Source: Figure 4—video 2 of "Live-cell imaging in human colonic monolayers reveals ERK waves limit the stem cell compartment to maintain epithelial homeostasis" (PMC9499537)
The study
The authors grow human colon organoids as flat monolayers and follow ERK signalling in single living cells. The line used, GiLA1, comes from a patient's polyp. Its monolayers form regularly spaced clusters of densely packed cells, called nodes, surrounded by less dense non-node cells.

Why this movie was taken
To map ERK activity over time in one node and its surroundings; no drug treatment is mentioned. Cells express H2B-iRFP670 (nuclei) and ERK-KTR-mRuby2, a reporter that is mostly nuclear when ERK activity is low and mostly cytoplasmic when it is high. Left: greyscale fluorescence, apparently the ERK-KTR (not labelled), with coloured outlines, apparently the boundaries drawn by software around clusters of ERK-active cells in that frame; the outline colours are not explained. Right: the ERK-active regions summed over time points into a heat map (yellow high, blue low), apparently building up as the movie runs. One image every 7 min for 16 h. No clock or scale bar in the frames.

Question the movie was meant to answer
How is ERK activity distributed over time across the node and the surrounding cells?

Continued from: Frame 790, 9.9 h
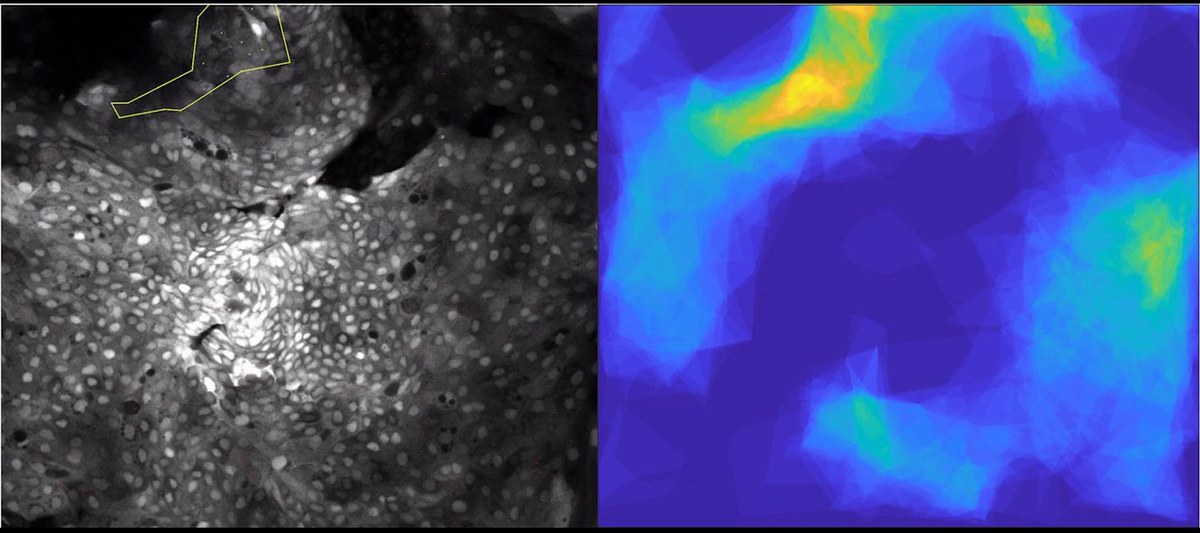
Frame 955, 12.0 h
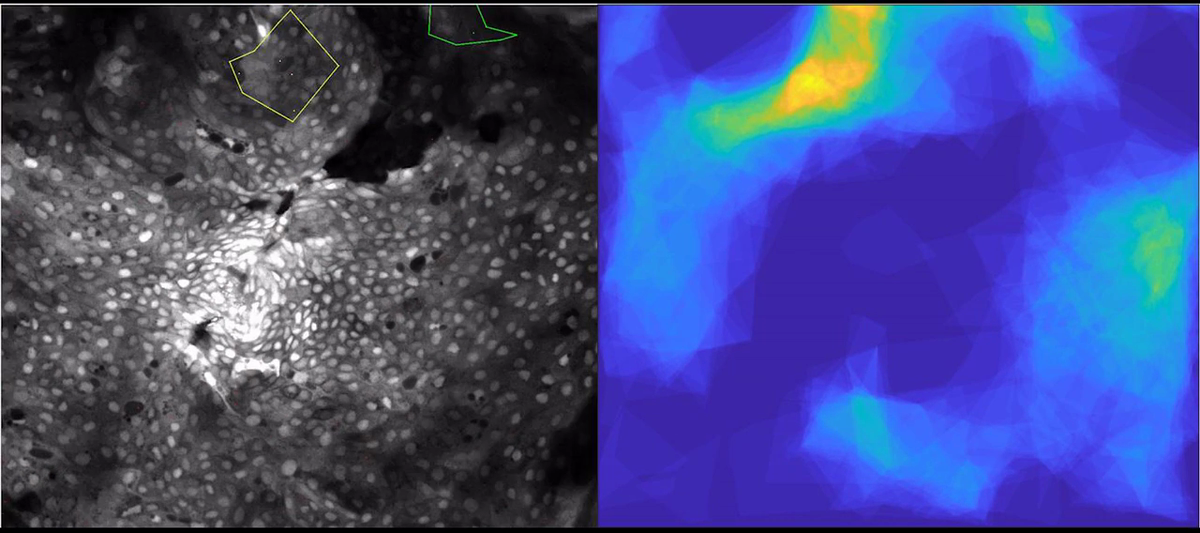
ERK activity now fires briefly on the right, then becomes largely confined to the epithelium above and to the upper left of the node, where it looks like overlapping pulses rather than sustained signalling. The domain above the node splits by 10.2 h. One part drifts toward the outer left edge and breaks up, while the other shrinks to a narrow strip by 10.9 h. A broader domain then fires in the upper-left epithelium at 11.3 h, and activity lies above the node by 11.6 h and farther right by 12.0 h. This resembles the 7.0 h route, partly reviving my idea of a preferred path. Outer-corner cells become easier to see here, so focus may exaggerate their recruitment.

On the right, a pulse enters along the field edge at about 10.1 h, forms a long strip there at 10.3–10.5 h as nuclei fade, and breaks into small patches by 10.7 h, well short of the node. Nuclei then regain strong contrast and stay bright from about 11.4 to 12.0 h. Cells there could re-fire within about 1.5 h earlier, so this quiet probably reflects missing triggers as much as refractoriness. The left flank keeps distinct nuclei, and the core and the spot below the node stay inactive. The summed map hardly changes, still peaking in the upper arc.

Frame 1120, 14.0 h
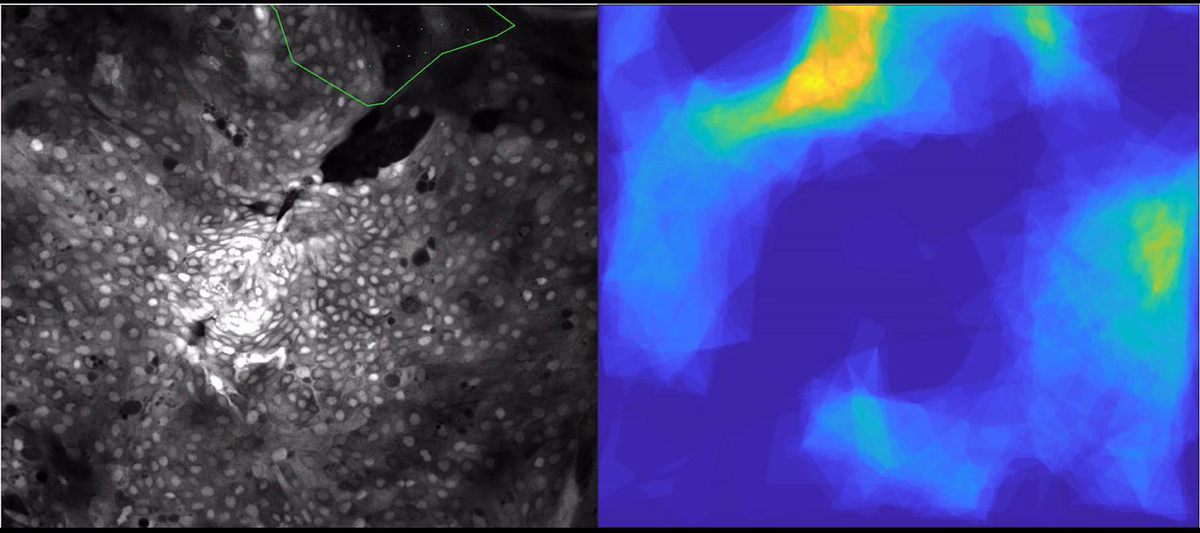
The right-hand epithelium ends its quiet spell with another ERK pulse, so its cells had remained excitable, which fits my idea that triggering was lacking. Activity appears at the field edge at 12.3 h and reaches inward as two patches by 12.7 h. Outlines vanish at about 12.9 h although edge nuclei stay faint, so ERK has probably not fully switched off; a long strip of edge cells is active at 13.0 h. A compact domain reaches inward at 13.3 h, activity shrinks to the edge by 13.4 h, and only a lower-right patch remains on this side at 13.7 h. Nuclei recover only toward 14.0 h, so this is one prolonged episode or two overlapping pulses. The source probably lies outside the field, and the activity stays short of the crowded cells.

Above the node, the earlier domain is gone by 12.3 h, but a broad one fires briefly at 12.5 h. Small patches follow around 13.0 h, until a new domain forms at about 13.6 h and extends beyond the dark gap by 14.0 h. Cells there are dim and sparsely scored, so its true extent is uncertain.

The left flank keeps distinct nuclei, and no domain forms there, in the core or beneath the node. The right-edge hotspot gains on the upper arc, reinforcing recurrent signalling in non-node cells.

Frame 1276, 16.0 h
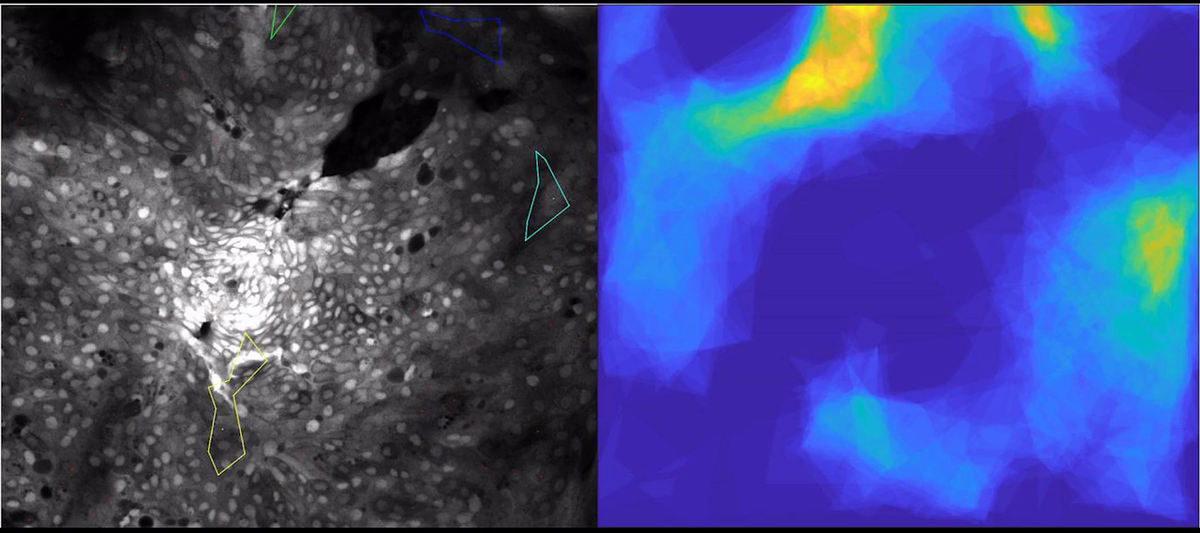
ERK signalling ends the movie with another wave entering the right-hand epithelium. That side is quiet at first, with bright nuclei. From about 15.4 h nuclei fade along the field edge, then within a few images across most of the non-node cells toward the node, as expected from KTR export. Separate outlined patches there merge into one broad domain at 15.9 h. Only a small patch is scored in the last image, yet most of these nuclei are still faint, so the pulse is more widespread than its outline. It again stops short of the crowded cells.

The domain above the node shrinks to the upper field edge by 14.4 h, while activity beyond the dark gap recurs in changing patches through 16.0 h and builds a strong cumulative hotspot. A small patch on the outer left from 15.4 h does not spread.

Beneath the node, ERK activity returns at 14.4 h and again from 15.3 h around the very bright cells, touching the node's lower margin. A local, intermittent stimulus is possible again, though unproven.

Node core and left-flank nuclei stay distinct. Over 16 h, collective ERK activity recurs in non-node cells, unevenly: it largely spares the core, but the spread cells to the lower left of the node are equally empty in the map, so crowding alone does not explain the gaps.

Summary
In this colon epithelium, ERK activity exports the KTR from nuclei, and its return to nuclei marks recovery. Activity came as multicellular pulses that passed through non-node cells with little cell displacement. Two large domains flanked the node at 0.0 h. The right one moved outward and left the field by about 0.9 h, while activity beneath the node persisted until about 3.6 h. A second left-flank pulse (1.8–2.6 h) travelled around the node into the upper epithelium. Pulses then recurred above the node and on the right, where most entered from the field edge (about 2.3, 3.4, 4.1, 10.1, 12.3 and 15.4 h). Between 7.0 and 9.2 h, activity ran up the right side to the dark gap and then back down, through cells that had recovered for only about an hour. The final right-hand pulse was still widespread at 16.0 h. In mouse intestinal organoids, ERK pulse propagation needs shedding of EGFR ligands and EGFR activity [PMC5988836]; that relay is probable here but not tested in this movie. In companion movies of these monolayers, a wave expands from an apoptotic cell, and none is seen around a fragmenting nucleus under an EGFR inhibitor. Dying cells could therefore be the unseen triggers here too. The crowded core stayed almost entirely outside every domain.

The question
Collective ERK activity is concentrated in parts of the non-node epithelium and largely excluded from the node. It is intermittent and uneven: the summed map at 1.4 h already shows a nearly empty core, and the maps at 5.6, 9.9 and 16.0 h keep it while hotspots settle above the node, beyond the dark gap and at the right edge. The spot beneath the node is active early and again briefly at the end. The left flank, active early, fades in relative terms. Not every non-node region is active: spread cells at the lower left are as empty in the final map as the core. The map counts software-defined clusters and its colours are rescaled over time. It also misses activity: at 16.0 h many right-hand nuclei had lost reporter outside any outline. A companion recording covers the first 10 h of this same node with nuclei marked. There, the median cytoplasm-to-nucleus ratio of core cells drifts slowly and never pulses, while flank and right-hand cells swing up and down, so the empty core is not just a clustering artefact. Isolated pulses in single core cells remain possible. One node cannot establish generality.

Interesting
1. Waves have no fixed source or direction, and incoming ones stop near the crowded cells. In a companion movie, PMA drives the reporter out of nuclei even in a crowded, whorled node, so the reporter works there. Node cells may instead sense or relay ligand poorly. Confidence is moderate for the stopping and low for the cause. Adding EGF uniformly, or activating EGFR optogenetically on either side of the border, while tracking single-cell KTR ratios, would test responsiveness.

2. The left flank pulses repeatedly early, then keeps distinct nuclei with only small, isolated patches from about 7 h, while the upper epithelium keeps firing. Ligand supply or sensitivity may have fallen locally, or the early activity may be a response to handling. Confidence is moderate for the change. Longer movies after a settling period, with EGFR or ADAM17 inhibition, could separate these.

3. The lower-left epithelium is about as sparse as the active right side, yet almost never joins a domain. Low density may permit waves without being enough to cause them; these cells may lack nearby triggers, or differ in state. Confidence is moderate for the pattern and low for the cause. Killing single cells by laser in quiet and active regions, with a caspase reporter, would show whether the quiet cells can carry a wave.

